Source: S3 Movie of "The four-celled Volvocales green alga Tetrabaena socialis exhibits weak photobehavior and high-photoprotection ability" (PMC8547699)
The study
The authors compare how two related green algae, the unicellular Chlamydomonas reinhardtii and the four-celled Tetrabaena socialis, respond to light. They track swimming under side illumination and around a light flash, and also measure photoreceptor currents and photosynthetic parameters.

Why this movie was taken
It is the Chlamydomonas recording for the flash test; a companion movie shows a T. socialis colony. One swimming C. reinhardtii cell (wild type; strain listed as CC-125) is filmed in dark field under dim red light (wavelength above 630 nm) with a high-speed camera at 400 frames per second. There is no fluorescent marker: the bright object is the cell against a dark background. The single panel has a cyan counter at lower left, which appears to be the camera frame number (about 2.5 ms per count, 1 to 369, so about 0.9 s in all). A white flash is given at counter 50. Playback is 20 times slower than real time, and some movie frames are repeats. No scale bar is visible in the frames supplied.

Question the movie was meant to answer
Does the cell's swimming change after the flash, and if so, how, when and for how long?

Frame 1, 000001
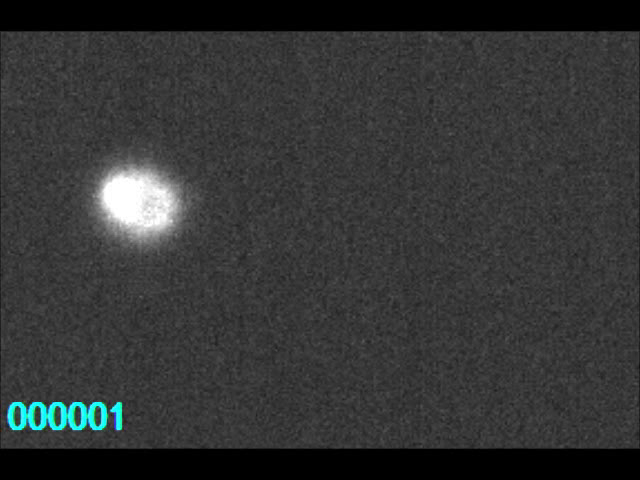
This single *Chlamydomonas* cell is about 120 ms from its flash, still in dim red light that should barely excite its photoreceptors. Known from other work, the cell is about 10 µm long, with a cup-shaped chloroplast filling its rear and two cilia at its front. The cilia pull it forward with a breaststroke at roughly 50-60 beats per second, while the body rotates about its long axis at around 2 turns per second [PMC7616094]. An eyespot on its side shades channelrhodopsins in the overlying membrane, so rotation lets the cell sense light direction and steer by adjusting the two cilia unequally.

A sudden strong flash tests a different response, photoshock. A large photoreceptor current can depolarise the cell, open voltage-gated CAV2 calcium channels in the cilia, and switch the beat to a symmetrical, undulating waveform that drives the cell backward for about half a second to a second [PMC9700795].

Here the cell body scatters light as a compact ovoid, more intensely at one end than the other, perhaps reflecting the chloroplast or the body's orientation. No cilium shows clearly in this frame. One frame cannot establish swimming direction or which end is anterior; the pre-flash frames must supply that baseline.

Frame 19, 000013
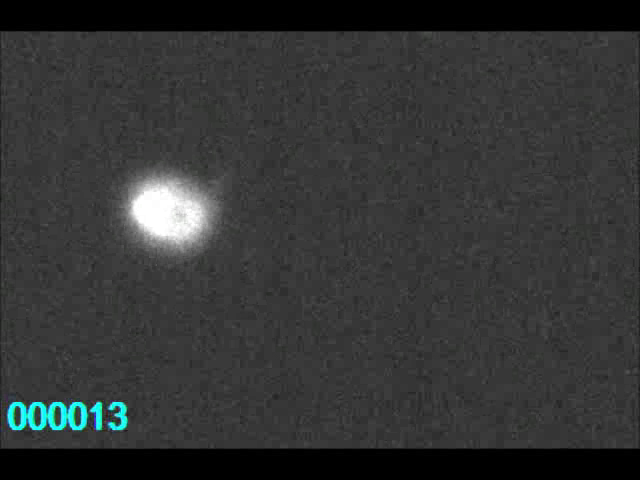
The cell is swimming forward by breaststroke, giving a clear pre-flash baseline. Its dimmer end leads, so that end is anterior, and the strongly scattering rear fits the position of the cup-shaped chloroplast.

The cilia are faintly visible at times. At count 5 a cilium reaches ahead of the anterior end; by count 7 ciliary scatter lies to the side and the body has jumped forward. The body surges about 0.4 body lengths between counts 4 and 8, slips back about 0.1 between 8 and 11, as scatter reappears in front, then advances again by 13. This surge and slip fits alternating power and recovery strokes, since a cell this small has essentially no inertia to coast on.

The ends of two successive slips, at counts 4 and 11, are seven counts apart, or about 57 beats per second. Between them the cell gains about 0.3 body lengths, roughly 180 µm/s for a 10 µm cell, which is typical for this species.

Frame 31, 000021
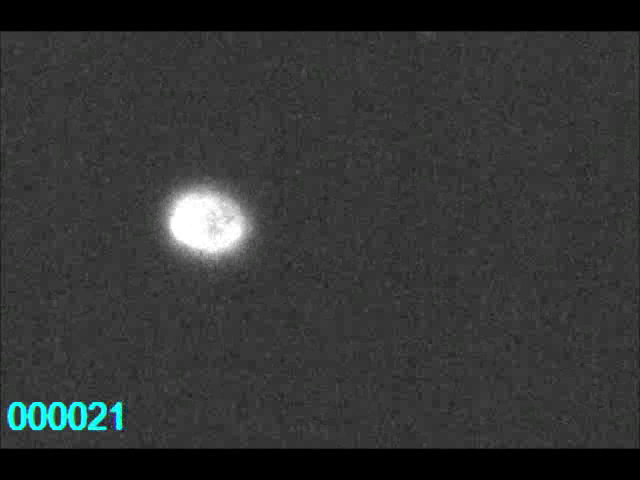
The cell is still swimming forward undisturbed, and this interval shows one complete breaststroke, about 72 ms before the flash. The power stroke already underway at count 13 carries the body forward about a quarter of its length by 15. The body then slips back roughly half that distance by 18, while a cilium appears stretched straight ahead of the anterior end, most clearly at 18. That posture fits the end of recovery, when the cilia, bent close to the body, have been unrolled forward and probably overlap in this view. The next power stroke follows at once, and the cell surges ahead between 19 and 21.

The slips end at counts 4, 11 and 18, each with a cilium reaching forward, so the beat repeats every seven counts, about 57 times per second. Brief backward slip is therefore normal here: photoshock would have to show as backward movement sustained over several beats.

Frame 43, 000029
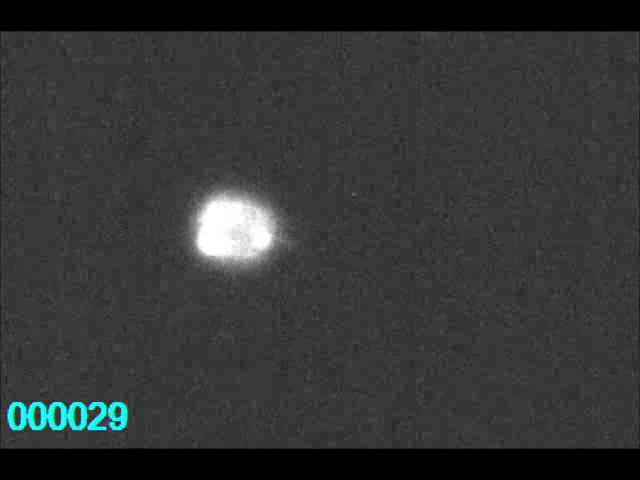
The cell completes another full breaststroke, and this time its recovery stroke can be followed directly. Between counts 22 and 25 ciliary scatter lengthens ahead of the anterior end, from a short stub to a thin, nearly straight process well over half a body length long, while the body slips back about a tenth of its length. This supports the earlier reading that the cilia unroll forward during recovery. The power stroke follows: from 25 the forward-reaching cilium disappears as it sweeps out of view, and the body surges ahead by about 0.4 body lengths by 29, where a short stub again marks early recovery.

Comparing the matching phases at 22 and 29, net progress is about 0.3 body lengths per beat, or roughly 170 µm/s for a 10 µm cell, with the beat steady at 57 per second. The altered scattering pattern inside the body probably reflects rotation, turning chloroplast lobes into different views; the visible cilium also now lies on the long axis, where at count 5 it lay to one side. The flash is still about 52 ms away.

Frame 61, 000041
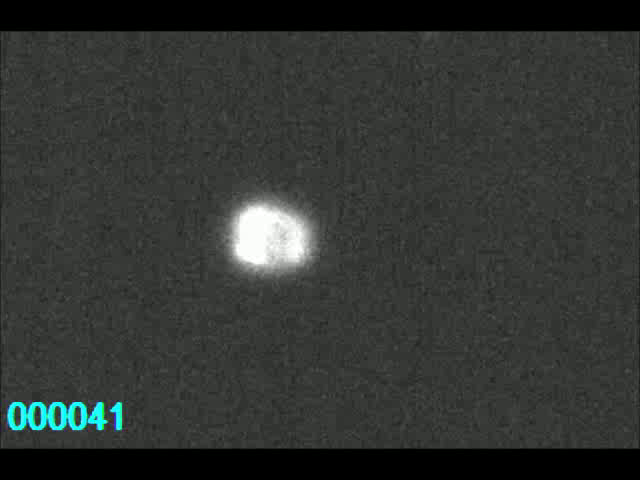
The cell keeps its forward breaststroke unchanged, completing nearly two more beats. During recovery it slips back about 0.13 body lengths between counts 29 and 32, while ciliary scatter lengthens into a thin, straight process ahead of the anterior end. By 35 this scatter has gone and the body has surged forward about 0.35 body lengths, as the power stroke sweeps the cilia out of view. The cycle then repeats: a stub at 37, an extended cilium with a similar slip at 39, and another surge by 41.

The slips end at 32 and 39, so the beat remains 57 per second, and the cell still gains about 0.3 body lengths per beat. The cilium points slightly oblique to the long axis and the path drifts the same way, probably part of a shallow helix, though this is too short to show a turn. The flash is about 22 ms away, little more than one beat, so the baseline is steady: slips stay brief and small.

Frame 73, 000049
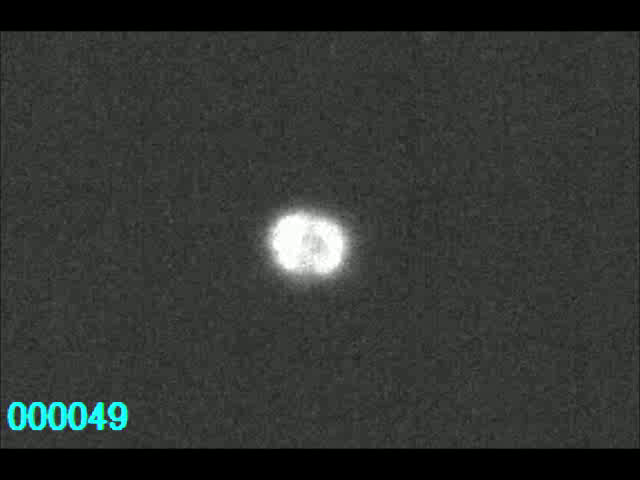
The cell is still in its forward breaststroke one count (2.5 ms) before the flash, and the start of a power stroke is now visible rather than inferred. The previous surge ends by 43. The body then slips back about 0.1 body lengths by 46, as a cilium unrolls and its scatter reaches obliquely ahead of the anterior end. By 47 that cilium has swung some 25-30° toward the cell's side while the body begins to advance, and by 49 the cilium is out of view and the body is about 0.4 body lengths ahead of its position at 46. Dynein-driven bending is therefore pulling the cell forward. Only one cilium shows clearly; its partner is probably out of focus or hidden by the tilt of the beat plane.

Extended cilia at 39 and 46 give about 57 beats per second, consistent with the baseline. The flash should therefore arrive late in this power stroke or at the start of recovery, so one ordinary backward slip afterward would not by itself indicate photoshock.

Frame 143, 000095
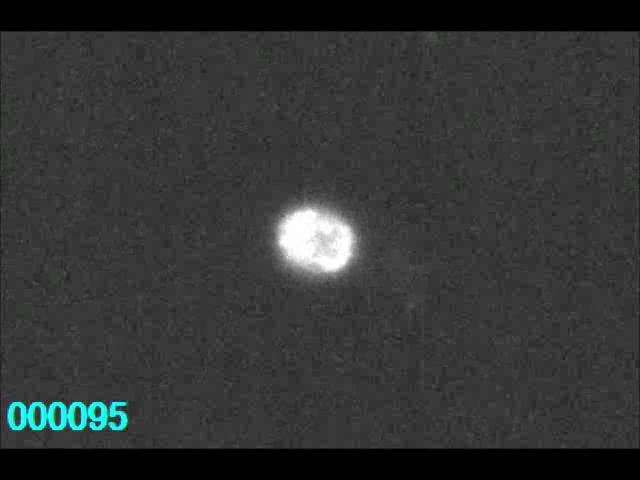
The cell has stopped its forward breaststroke and is now backing up, the photoshock response. The switch is not instant. After the flash the cell slips back normally to count 53, a cilium unrolls, and a full power stroke sweeps it to the cell's side by 55-56, carrying the body 0.4 body lengths forward by 57. The next stroke is weak: after the slip to 61 the body gains only about 0.14 body lengths, and its axis turns some 20°. That is the last forward gain; from about 65, some 37 ms after the flash, the cell drifts rear end first. The 40 ms reported for this switch in other work is similar [PMC9700795]. Retreat almost pauses between 68 and 80, then becomes steady, reaching about 0.2 body lengths by 95.

The cilia no longer sweep back along the body. Both appear faintly as a forward-pointing V, clearest at 70-72, curved and changing shape, and the body rocks in step every 4.5-5 counts, about 85-90 times per second against 57 before the flash. This fits a faster, symmetrical, undulating beat pushing fluid ahead. Probably channelrhodopsin current depolarised the cell and calcium entering the cilia switched their dynein-driven bending pattern. The response has not ended by 95, about 112 ms after the flash.

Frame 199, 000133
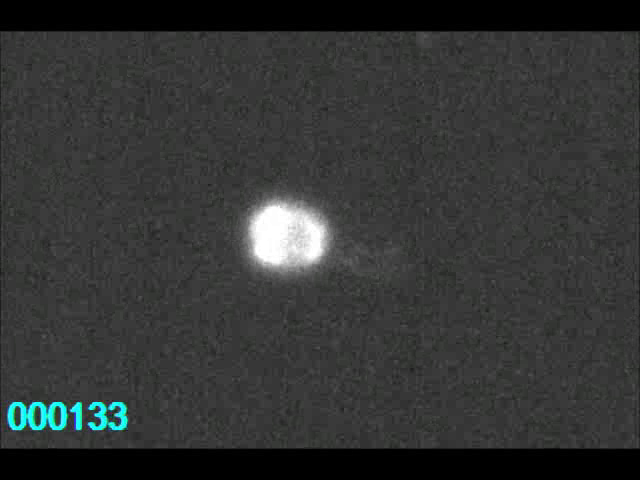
The cell is still in photoshock, now swimming steadily backward about 210 ms after the flash. It retreats rear end first by about 0.36 body lengths over these 95 ms, roughly 37 µm/s for a 10 µm cell, faster than during the slow start of the reversal. No renewed forward progress appears.

The cilia stay ahead of the anterior end instead of sweeping back along the body. Their scatter is curved at 108, bent near the tip at 120, and stretched forward as a faint, wavy pair at 133, which fits the undulating waveform. The beat is also visible as a rhythm: ciliary scatter and the rocking of the body both repeat about every five counts, or 82 times per second. The cilia therefore still beat well above their pre-flash 57 per second, though slightly slower than just after the reversal, and each beat moves the body back only about 0.04 body lengths.

Calcium inside the cilia therefore probably remains high enough to hold this beat mode, long after a brief photoreceptor current would have ended. The body's long axis also tilts slightly, so backing is not perfectly straight.

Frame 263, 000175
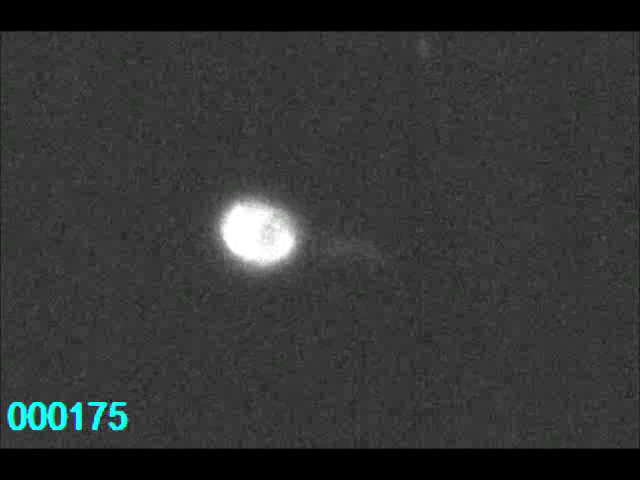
The cell is still in photoshock about 310 ms after the flash, with no sign yet of returning to the breaststroke. It backs up another 0.36 body lengths over 105 ms, or about 35 µm/s for a 10 µm cell, bringing the total retreat to a little under one body length. The speed is unchanged from the previous interval, so the reversed thrust is not visibly fading.

The cilia remain ahead of the anterior end. They extend as a thin oblique process about every five to six counts, for example at 153, 158, 163, 169 and 174, and fade to a patch between. The body rocks at the same pace, so the beat has slowed from about 82 to about 73 per second while backing speed holds; each beat therefore pushes the cell slightly farther. This fits continued undulation, with calcium probably still above the level at which the breaststroke returns but perhaps falling, though this movie does not measure it.

The body's long axis, which had swung round by about count 133, tilts back again by 175, and its dim anterior zone, perhaps cytoplasm within the chloroplast cup, changes shape. The cell is therefore probably also rolling or wobbling as it backs up.

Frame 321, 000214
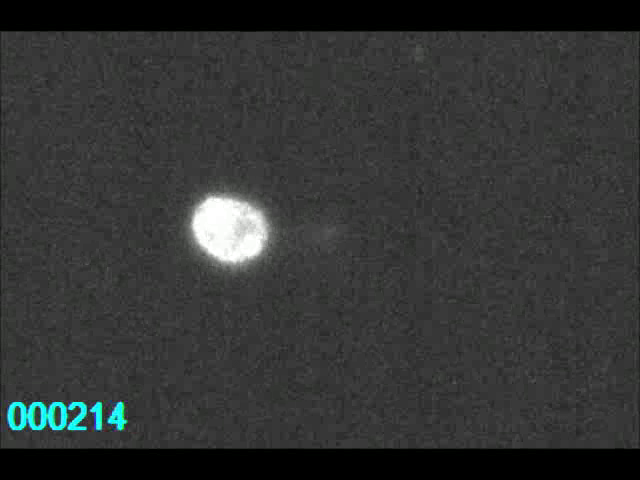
The cell is still in photoshock 410 ms after the flash, and its backward speed is holding. It retreats about 0.35 body lengths in 98 ms, or about 36 µm/s for a 10 µm cell, bringing the total retreat to roughly 1.3 body lengths. None of the large forward surges of the breaststroke appears.

The beat itself is changing, however. Ciliary scatter and body rocking now repeat about every six counts, or 67-70 times per second, down from 73. The scatter stays ahead of the anterior end but disappears for longer within each cycle: it breaks into a short base and a separate outer patch at 188, broadens at 207, and leaves mainly an outer patch at 214. Bends moving the cilia in and out of focus could produce this, as could strokes reaching farther to the side.

The rocking also widens, from about 15° to more than 20° by the last cycles; the strong tilt at 214 is one extreme of that swing. The two cilia may therefore be falling out of balance. In other work photoshock lasts about half a second to a second [PMC9700795]; ciliary calcium may be falling here, but not yet enough to restore the breaststroke.

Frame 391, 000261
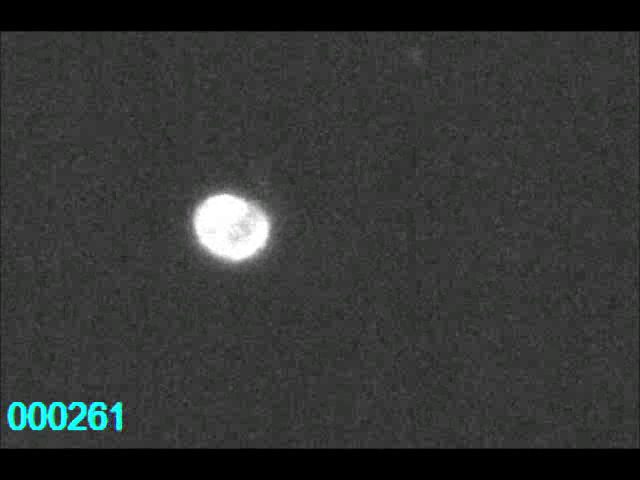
The cell is coming out of photoshock: backward swimming slows, then ends at about count 248, roughly 495 ms after the flash. Between 214 and 248 net backing falls to about half its earlier speed and becomes stop-and-go. The cell begins to nudge forward within each cycle, by about 0.05 body lengths near 225 and 0.07 near 238, then loses the gain again. The beat has meanwhile dropped to about 57 per second, so its frequency is back at baseline before its direction is.

The first real power stroke follows. Between 249 and 254 the body jumps forward about 0.2 body lengths, while ciliary scatter lies beside the anterior end; it then slips back more than half that distance by 258, as a cilium reaches obliquely ahead at 257, and a second surge is underway by 261. Breaststroke has therefore begun, but long slips leave little net gain.

From about 222 scatter ahead of the anterior end is faint and brief, and the body rocks by 35-40°, a sign that the cilia are returning to broad, lateral strokes that are strongly unequal or out of step. Ciliary calcium has probably fallen to near the threshold for breaststroke.

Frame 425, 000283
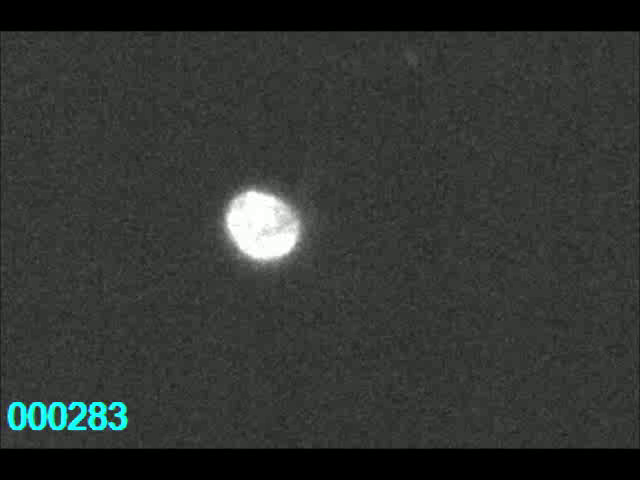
The cell has resumed forward swimming with recognisable ciliary strokes by about 580 ms after the flash, but it is not yet back to normal. It gains about 0.4 body lengths in 55 ms, or roughly 70 µm/s for a 10 µm cell, less than half its pre-flash speed.

Its body now rocks by 40-45° on every beat, several times the swing before the flash. The extremes at 264, 271 and 279 give about 54 cycles per second, close to the baseline beat. Faint ciliary scatter reaches obliquely ahead at 272 and 279. The larger advances follow, by 276 and 283, as the anterior end swings away from that cilium, as expected if its power stroke pulls harder than its partner's or out of step with it.

The cilia are therefore probably beating asymmetrically again, but without full left-right coordination. Ciliary calcium may still be settling, with the two cilia recovering unequally; in other work calcium modulates the two cilia differently [PMC11098555].

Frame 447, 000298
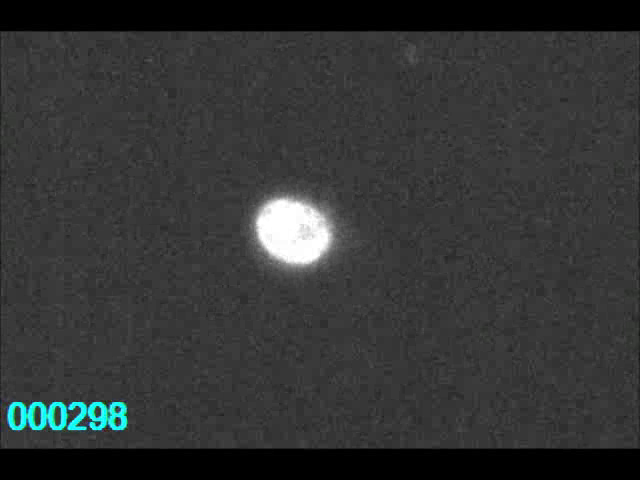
The cell's breaststroke is now rhythmic again, although each stroke still gains less ground than before the flash, about 620 ms earlier. Ciliary scatter lies ahead of the anterior end at counts 286 and 293, lengthens into a thin oblique process at 288 and 295 as the body slips back very slightly, then disappears by 291 and 298 as the body surges about 0.2 body lengths. This repeats the baseline recovery-then-power sequence every 7 counts, about 57 beats per second.

Matched phases show a gain of about 0.16 body lengths per beat, or roughly 90 µm/s for a 10 µm cell, up from 70 but only about half the baseline. Beat frequency has therefore recovered before propulsion per stroke. The anterior end still swings away from the visible cilium during its power stroke, but the rocking narrows from about 35° to 20° across these beats, so left-right coordination is probably improving as ciliary calcium settles. Swimming partly out of the focal plane could also shorten the apparent advance.

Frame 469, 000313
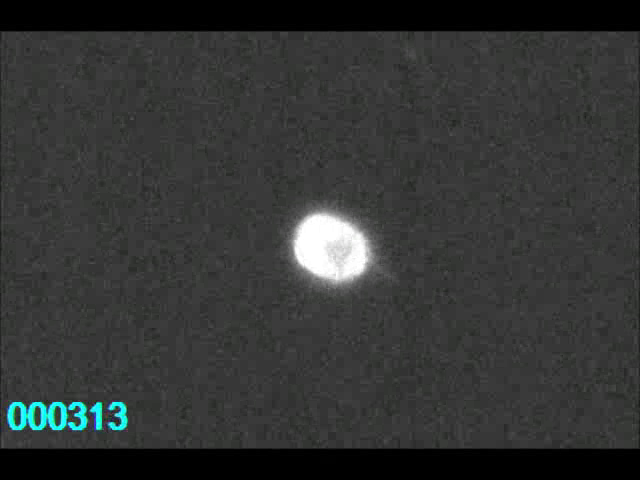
The cell is still recovering its forward breaststroke, and each stroke now carries it further, about 660 ms after the flash. Ciliary scatter reaches ahead of the anterior end at counts 303 and 310, and the body surges nearly 0.3 body lengths just after each. The beat stays near 57 per second. Comparing matching phases, the cell gains about 0.22 body lengths per beat, or roughly 125 µm/s for a 10 µm cell, up from 90 but still short of the baseline 175.

During recovery strokes the body slips back about 0.08 body lengths, close to the baseline 0.1, so the shortfall lies mainly in smaller surges than the 0.4 seen before the flash, either weaker power strokes or motion out of focus. The cilium points to one side of the long axis at 303 but nearly along it at 308. That change, with the clearer dim anterior zone at 313, suggests that the body is rolling. Mild rocking persists, so left-right balance is probably still settling as ciliary calcium returns to rest.

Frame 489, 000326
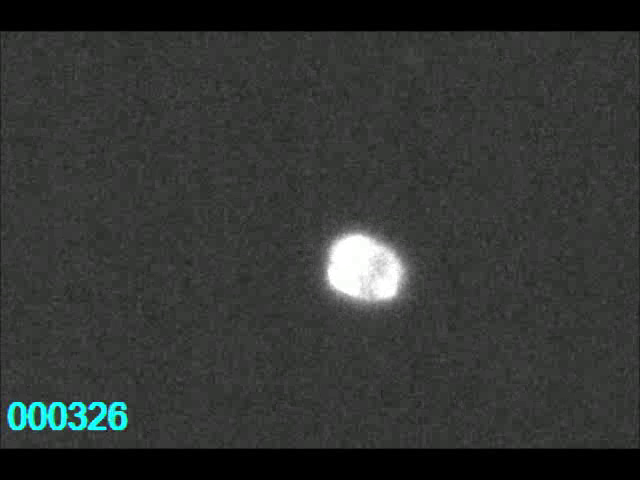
The cell's breaststroke is nearing its pre-flash vigour about 690 ms after the flash, with ground gained per stroke still climbing. Two power strokes stand out, at 317-319 and 324-326. Each carries the body forward about 0.25 body lengths within 5 ms as ciliary scatter disappears from ahead of the anterior end. Matching phases seven counts apart keep the beat near 57 per second and give 0.25-0.3 body lengths per beat, or roughly 160 µm/s for a 10 µm cell, up from 125 and approaching the baseline 175.

The body slips back about 0.08 body lengths between 313 and 316 as a cilium unrolls to more than half a body length, much as at baseline. The cilium points more to one side at 323 than at 315, probably because the body is rolling; in earlier beats it lay on the other side. Rocking is now slight, about 7°, suggesting that the two cilia pull almost equally and that ciliary calcium is probably near its resting level.

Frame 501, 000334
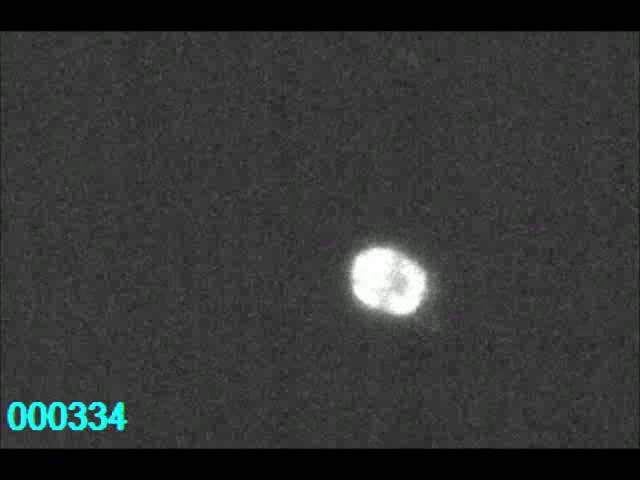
The cell completes another breaststroke about 710 ms after the flash, and its progress per stroke is now only slightly below the pre-flash baseline. The last power stroke fades by count 327. As a cilium unrolls, its scatter reaching obliquely ahead of the anterior end by 330, the body slips back about 0.06 body lengths. By 331 that cilium has begun to swing toward the cell's side, and by 333 it is out of view while the body has surged about 0.25 body lengths in 5 ms. This is the same start of the power stroke seen at 46-47, just before the flash.

Matching phases seven counts apart give about 0.27 body lengths per beat, or roughly 150-155 µm/s for a 10 µm cell, with the beat still near 57 per second. The body rocks by only about 6°, so both cilia are probably pulling about equally, with ciliary calcium near rest. The backward slip remains slightly smaller than baseline, though that difference is near the measurement limit.

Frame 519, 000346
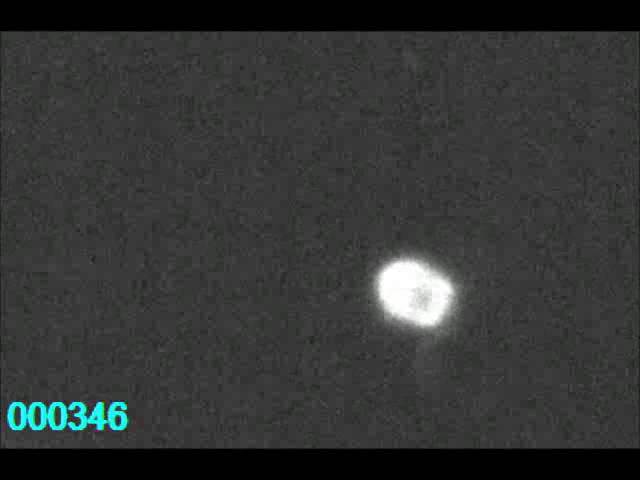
The cell keeps swimming forward by breaststroke about 740 ms after the flash, with no return of backward swimming, and the cilium can now be followed further into its power stroke. At count 336 ciliary scatter reaches ahead of the anterior end and the body is slipping back, by about 0.08 body lengths in all. By 338 the cilium has swung roughly 40° toward the cell's side, its outer part curving forward. The tip therefore trails the base, probably because fluid drag bends the shaft as dynein drives it back. The body then surges about 0.25 body lengths by 340. After another small slip at 344, the next surge is underway at 346, with the cilium slightly further around than at 338. Eight counts separate these similar postures, as expected for a seven-count beat near 57 per second.

Matching phases give about 0.25 body lengths per beat, or roughly 145 µm/s for a 10 µm cell. Propulsion has therefore levelled off somewhat below the baseline 0.3, through slightly weaker strokes or a path now tilted out of the focal plane.

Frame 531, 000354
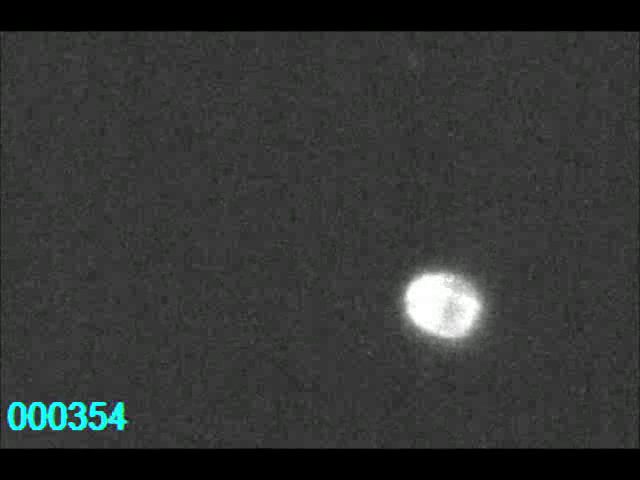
The cell continues forward by breaststroke about 760 ms after the flash, with one power stroke ending and another nearly complete. The first carries it about 0.15 body lengths to count 348. Recovery then moves it back about 0.08 body lengths by 350, with a barely visible cilium pointing ahead at 349. The next power stroke advances it about 0.3 body lengths in 10 ms; faint ciliary scatter lies beside the anterior end at 352-353 and is gone by 354.

Matching phases give 0.25-0.28 body lengths per beat, or roughly 145-160 µm/s for a 10 µm cell, at 57 beats per second. Propulsion is holding a little below the baseline 175.

The anterior end swings about 15° away from the visible cilium between 349 and 353, more than in the preceding beats. Slight inequality of the two cilia may remain from recovery, or be the ordinary imbalance that, in other work, helps produce a helical path.

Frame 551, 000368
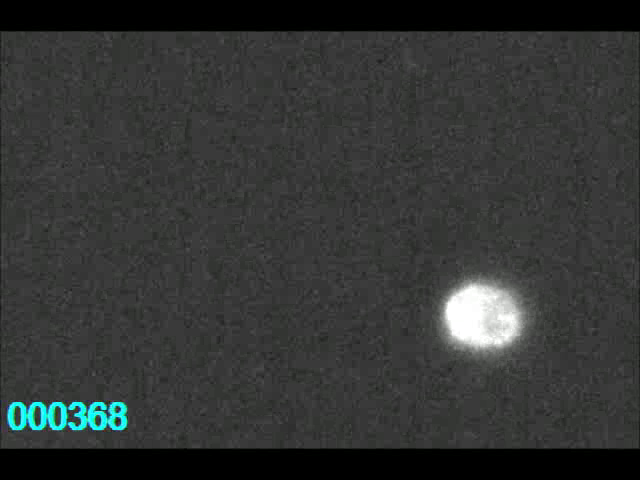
The cell is still swimming forward by breaststroke about 795 ms after the flash, completing two more beats with no second photoshock. It pauses at counts 354-356, slips back slightly, reaches about 0.25 body lengths ahead by 361, slips back 0.07 by 364, then gains another 0.3 by 368. Matching phases give about 0.25 body lengths per beat, or roughly 140 µm/s for a 10 µm cell. A shortfall from the baseline 175 therefore persists, or the path now tilts out of focus. The cilia are nearly invisible, which fits the beat plane turning edge-on as the body rolls.

The body rocks by about 15°, tilting most near 356 and 363, so unequal pulling continues once per beat.

Overall, the flash halted forward swimming within about 35 ms, after one full stroke and one weak one, and reversed it until roughly half a second. During the reversal the beat first sped up, then slowed back to its original rate. Rhythm recovered before propulsion and left-right balance, probably as ciliary calcium fell.

